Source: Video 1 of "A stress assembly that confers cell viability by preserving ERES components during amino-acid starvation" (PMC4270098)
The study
The authors incubate cultured Drosophila S2 cells in Krebs Ringer Bicarbonate buffer (KRB), which contains glucose and salts but no amino acids, and examine what happens to the machinery that exports proteins from the endoplasmic reticulum (ER).

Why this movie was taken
It follows the response to starvation in living cells. The S2 cells stably express GFP-Sec23 (shown in grey). Sec23 is a subunit of the inner COPII coat, which in normally growing cells works at ER exit sites. There is a single panel with two main cells and parts of neighbouring ones at the edges. Cells were placed in KRB at t = 0, at 26°C, and imaged on a widefield fluorescence microscope, 10 z planes 0.7 µm apart at each time point, one time point every 3 min for about 1 h (23 frames). No clock or scale bar is visible in the frames seen.

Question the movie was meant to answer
Does the distribution of GFP-Sec23 in the cell change during the first hour without amino acids, and if so, how and when?

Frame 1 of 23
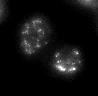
These Drosophila S2 cells are still exporting protein from the ER through an apparently ordinary set of exit sites, since amino acids have only just been withdrawn. At such sites, known from other work, the GTPase Sar1 inserts into the ER membrane and recruits Sec23–Sec24, the inner COPII coat. Sec24 selects cargo, Sec23 stimulates Sar1's GTP hydrolysis, and Sec13–Sec31 forms the outer cage, with Sec16 helping to organise the site. In S2 cells each exit site lies beside its own Golgi stack, and a cell has many such units. Coat subunits normally cycle rapidly between membrane and cytosol, so GFP-Sec23 reports the balance between assembled sites and a soluble pool.

Both pools are visible here: the upper cell has about 20 small puncta in scattered groups, in line with the 15 ± 7 exit sites reported for growing S2 cells [PMC5127640], over a cytoplasmic haze. The lower cell concentrates Sec23 in a few brighter clusters along one side, with separate puncta elsewhere. The two cells give nearly the same total signal, so the lower cell probably does not express more GFP-Sec23; it is smaller and has crowded sites that the optics cannot separate. Its clusters therefore need not be a starvation response.

Without amino acids, protein synthesis and cargo supply should fall and nutrient signalling should change. The buffer also imposes a moderate sodium stress [PMC8445602]. The experiment asks whether Sec23 then stays at exit sites, disperses into the cytosol, or gathers somewhere else.

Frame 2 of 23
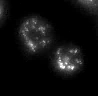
Three minutes into starvation, both cells still hold Sec23 at many exit sites, with no clear loss to the cytosol and no new kind of structure. The sites have changed places, though. In the upper cell, puncta now outline a darker central region, probably the nucleus, which the ER surrounds, and one group near its lower edge has drawn into a brighter patch. In the lower cell, the large clusters stay on the same side but now resolve into several separate bright spots, which supports crowded exit sites over a single mass.

Coat exchange within seconds does not itself move a site; the sites probably shift with the ER membrane that carries them, helped by slight rotation of these rounded cells. At one image per three minutes, individual puncta cannot be followed, so I would not call the brighter patch fusion or a starvation response yet.

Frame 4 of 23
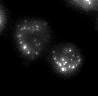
Between about 6 and 9 minutes without amino acids, Sec23 begins to look concentrated into brighter, rounder spots, the first hint that the exit sites are being remodelled. They have not yet become fewer: the upper cell still has about 20 resolvable puncta and the lower cell about 15. In the upper cell, the crowded string of puncta along one flank was still there at 6 minutes; now that flank carries one bright round spot and a few smaller ones, while the side facing the lower cell has only a few faint puncta. The lower cell's clusters have opened into discrete, compact spots, which raises rather than lowers the number that can be told apart.

The cytoplasmic haze has not clearly risen, so Sec23 is not simply falling off membranes into the cytosol. Because the coat exchanges quickly, some sites could grow by capturing Sec23 released from others; neighbouring sites could also be coalescing. The movie cannot yet separate these. Cell rotation or a focus shift could sharpen spots too, and both cells have moved, so the change must persist before I would call it a starvation response.

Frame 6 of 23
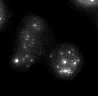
By 15 minutes, the upper cell has concentrated much of its punctate Sec23 in one compact, round body, so the early hint of remodelling has persisted. The body still holds only about a twentieth of the cell's whole signal; most of the light comes from haze and unfocused material. At 9 minutes, the brightest spot sat in a row of separate exit sites; at 12 minutes, a two-lobed body occupied that flank; now one round spot lies at the cell's lower end, with fainter puncta elsewhere. This order favours neighbouring sites meeting and merging, and the round body holds about nine tenths of the two lobes' combined signal, as a merger would give. A two-lobed body viewed end-on would also look round and keep its signal. Smaller sites may also be feeding it through Sec23 exchange.

The upper cell has elongated meanwhile, so shape change and rotation may have carried sites together or out of focus. The lower cell lags or differs: it holds one large central spot, but its lower cluster is still an irregular band of several sites. Neither cell shows a clear rise in cytosolic haze, so release into the cytosol is not apparent.

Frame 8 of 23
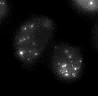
The upper cell keeps its brightest Sec23 assembly as one lasting body, so this is more than a passing overlap of exit sites. It stays the brightest and roundest structure from 15 to 21 minutes while the cell goes from elongated to curved to more rounded, which makes an end-on view of a two-lobed body less likely. It has not grown, and even dims by about a fifth, while the resolvable puncta of this cell fall from about 15 to 10. The smaller sites that disappear are therefore not visibly adding to it; some may dissolve and others leave focus. Several puncta remain along the flank.

The lower cell is still rearranging its sites. Its large central spot is no longer separate at 18 minutes, when an arc of touching spots fills the lower side; by 21 minutes that crowd has opened into a short rod, a few compact round spots and patches of fainter ones. The rod could be two sites fusing or merely touching, and rotation probably contributes, so merging is not established. Cytosolic haze does not rise in either cell, which still argues against wholesale release of Sec23.

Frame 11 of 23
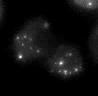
By 30 minutes, the lower cell shows the pattern the upper cell adopted earlier: one large, round Sec23 body with smaller sites around it. It gets there unevenly. At 24 minutes its brightest sites huddle in a tight group; at 27 minutes they lie in an arc under the cell edge beside a blurred patch; at 30 minutes a single bright body sits where that patch was, and the arc has dimmed and broken up. Merging would explain this, but the body could also have rotated back into focus, perhaps even as the central spot seen at 15 minutes. The fall in bright sites therefore supports consolidation without proving it.

The upper cell's body has now lasted 15 minutes without obvious growth, and its flank puncta persist, so these remaining exit sites are not being rapidly absorbed. That suggests Sec23 is held in a stable assembly, although its molecules may still exchange. The lower cell's extra haze at 27 minutes is gone by 30, so it was probably defocus, not coat release.

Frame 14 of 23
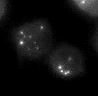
By 39 minutes the lower cell has gathered most of its punctate Sec23 into four compact, round bodies lying close together, although these hold only about a seventh of the cell's total signal. This happens stepwise: at 33 minutes its arc is still a huddle of small exit sites plus one outlier, at 36 minutes three bright spots stand there, and by 39 minutes four form a short chain, with resolvable puncta down from about 12 at 30 minutes to 5. Neighbouring sites probably coalesce, perhaps also drawing in exchanging Sec23. The large body blurs at 36 minutes, then probably returns as the chain's uppermost member, so it went out of focus and did not dissolve. This cell is now making several comparable bodies, not one dominant body.

The upper cell changes less. Its main body shifts along the flank without growth, and its fainter puncta vary in number but return, so some exit sites or remnants coexist with it. At its far end, where there was only a blurred patch at 30 minutes, a second compact body is in focus from 33 minutes; it may have formed there or come into focus. Neither cell shows a clear rise in haze, which still argues against large-scale release.

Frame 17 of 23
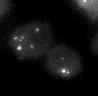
By 48 minutes the lower cell has replaced its chain of four Sec23 bodies with one large round body and a smaller one beside it, the clearest evidence yet for coalescence. At 42 minutes two of the chain's members touch, and by 45 minutes a single, larger round spot lies there, carrying about the same signal as the touching pair together. That makes loss of one partner from view less likely and favours true merger. Approach, contact and rounding within minutes suggest a fluid assembly in which Sec23 is concentrated but still mobile, though overlap in depth could mimic the last step.

The other pair has become one small spot after passing through a blurred patch. The small spot holds only about a third of that pair's earlier signal and the large body has not gained the rest, so part of it has probably left focus or dispersed. The four comparable bodies I described earlier now look like an intermediate stage.

The upper cell consolidates less. Its main body persists and two faint inner puncta probably join, but three flank puncta stay close together without merging for at least six minutes, so proximity alone is not enough. The haze shows no rise that would indicate coat release.

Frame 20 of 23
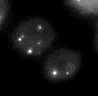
By 57 minutes the upper cell has also consolidated its exit sites further, and both cells now hold most of their punctate Sec23 in a few round bodies, about six in the upper cell and two in the lower. The upper cell's three flank puncta become two by 51 minutes, one clearly brighter than before and with nearly the signal of the largest flank punctum plus one small one, so two probably merged after slow contact. The remaining pair then changes orientation but stays separate, and the main body moves along the cell edge as the cell rounds, probably partly by rotation.

The upper cell's bodies also brighten. Between 48 and 57 minutes the main body gains about a quarter, the body at the far end about 40%, and the larger flank body more than its merger explains, while the cell's total signal and haze are about the same at both times. Sec23 may therefore be entering these bodies from smaller sites or from the cytosol, though better focus could contribute.

The lower cell's large body stays single and round for nine minutes while its small neighbour moves away. An overlap in depth would probably have come apart during such movement, so this strengthens the case for true coalescence. A hazy patch beside the small spot is probably an out-of-focus assembly, though local dispersal is possible.

Other work reports that such bodies store COPII proteins and protect them from degradation during starvation [PMC5127640]; this movie cannot show that function.

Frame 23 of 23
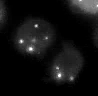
After just over an hour without amino acids, both cells keep most of their punctate Sec23 in a few round bodies, about five in the upper cell and three in the lower. These bodies make up only about a fifth of each cell's signal; the rest is soluble, in unresolved small sites, or out-of-focus light. Consolidation has slowed. The largest body in each cell persists without obvious growth, but the upper cell's larger flank body brightens by about 30%. It does not fuse with its smaller partner, which probably drifts inward, blurring, sharpening and blurring again as it changes depth.

In the lower cell, a small body appears to touch the large one at 63 minutes, but a small body lies clear of it at 66, so contact or overlap probably did not end in fusion. The nearby haze gives way to a distinct spot, which supports defocus over dispersal.

Cytosolic haze shows no marked rise, so the change is mainly in how punctate Sec23 is arranged, though a modest exchange with the soluble pool cannot be excluded. The bodies fit the reversible, COPII-containing Sec bodies described in starved S2 cells, typically 7 ± 3 per cell [PMC5127640], but this movie tests neither reversibility nor composition, and lacks a fed control.

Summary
In growing cells, Sar1 recruits Sec23–Sec24 to ER exit sites, where the COPII coat packages cargo; coat subunits exchange rapidly with the cytosol. At 0 min the upper cell has about 20 small Sec23 puncta, and the lower cell has crowded clusters plus separate puncta. Brighter, rounder spots first appear at 9 min; the number of spots falls later.

The upper cell forms one bright round body by 15 min, and its puncta fall to about 12 by 18 min and 8 by 30. The body does not grow until about 54 min; it and two other bodies are then brighter by 57 min. Two flank puncta probably merge by 51 min. The lower cell lags, with a dozen or more puncta until 30 min, a chain of four bodies at 39, then one large and one smaller body at 48. By 66 min about five bodies remain in the upper cell and three in the lower.

Neighbouring sites probably coalesce, as the conserved signal of one merging pair suggests. Faster imaging of starved mammalian cells shows small foci fusing until they reach a stable size [PMC10112967]. Smaller sites may also lose Sec23 to larger ones. The movie does not test the trigger. In other work on S2 cells, mTORC1 inhibition alone is not enough; the buffer acts through sodium stress together with ER stress caused by amino-acid loss [PMC8445602], and the ADP-ribosylating enzyme dPARP16, which modifies Sec16, is required [PMC5127640].

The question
Yes: punctate GFP-Sec23 moves from many small exit sites into a few bright, round bodies, although these hold only about a fifth of each cell's light at the end. Frame 1 shows the starting pattern, frame 4 the first hint and frame 6 the upper cell's first lasting body; frames 11, 14 and 17 show the lower cell's later, stepwise consolidation, and frame 23 the end state. The fall in number is mostly complete by about 42–57 min.

The movie answers whether and when clearly for these two cells, but how only partly. Three-minute sampling, cell rotation and defocus obscure individual mergers. Without a fed control in this movie, starvation is not isolated as the cause. Composition is untested here; reversal is shown by the same study's recovery movie, in which starved cells returned to full medium replace a few large bodies with many small puncta within the hour.

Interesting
Touching bodies have different fates. Two chain members become one round body by 45 min, whereas the lower cell's apparent contact at 63 min does not end in fusion. In the study's bleaching movie, the dark half of a half-bleached body refills while its other half slowly dims, and a fully darkened neighbour hardly recovers. Sec23 may thus mix within a body but exchange little with the outside; tethering to ER or stiffening with age could limit later fusion. Confidence is moderate; fast 3D imaging and bleaching of young and old bodies would test it.

The two cells consolidate at different times although their total Sec23 signals are nearly equal at the start. Crowding of exit sites or metabolic state could set the pace, with total Sec23 a less likely cause. Confidence is low with two cells; endogenously tagged Sec23 and many cells would test it.

The darkest part of the upper cell brightens modestly between about 30 and 42 min, and the dark, probably nuclear, region of frame 4 is gone later, while the typical haze hardly changes. Some Sec23 may become soluble or enter the nucleus, though rotation, rounding, defocus or display scaling could explain this. Confidence is low; confocal quantification with nuclear and ER markers and fixed scaling would test it.

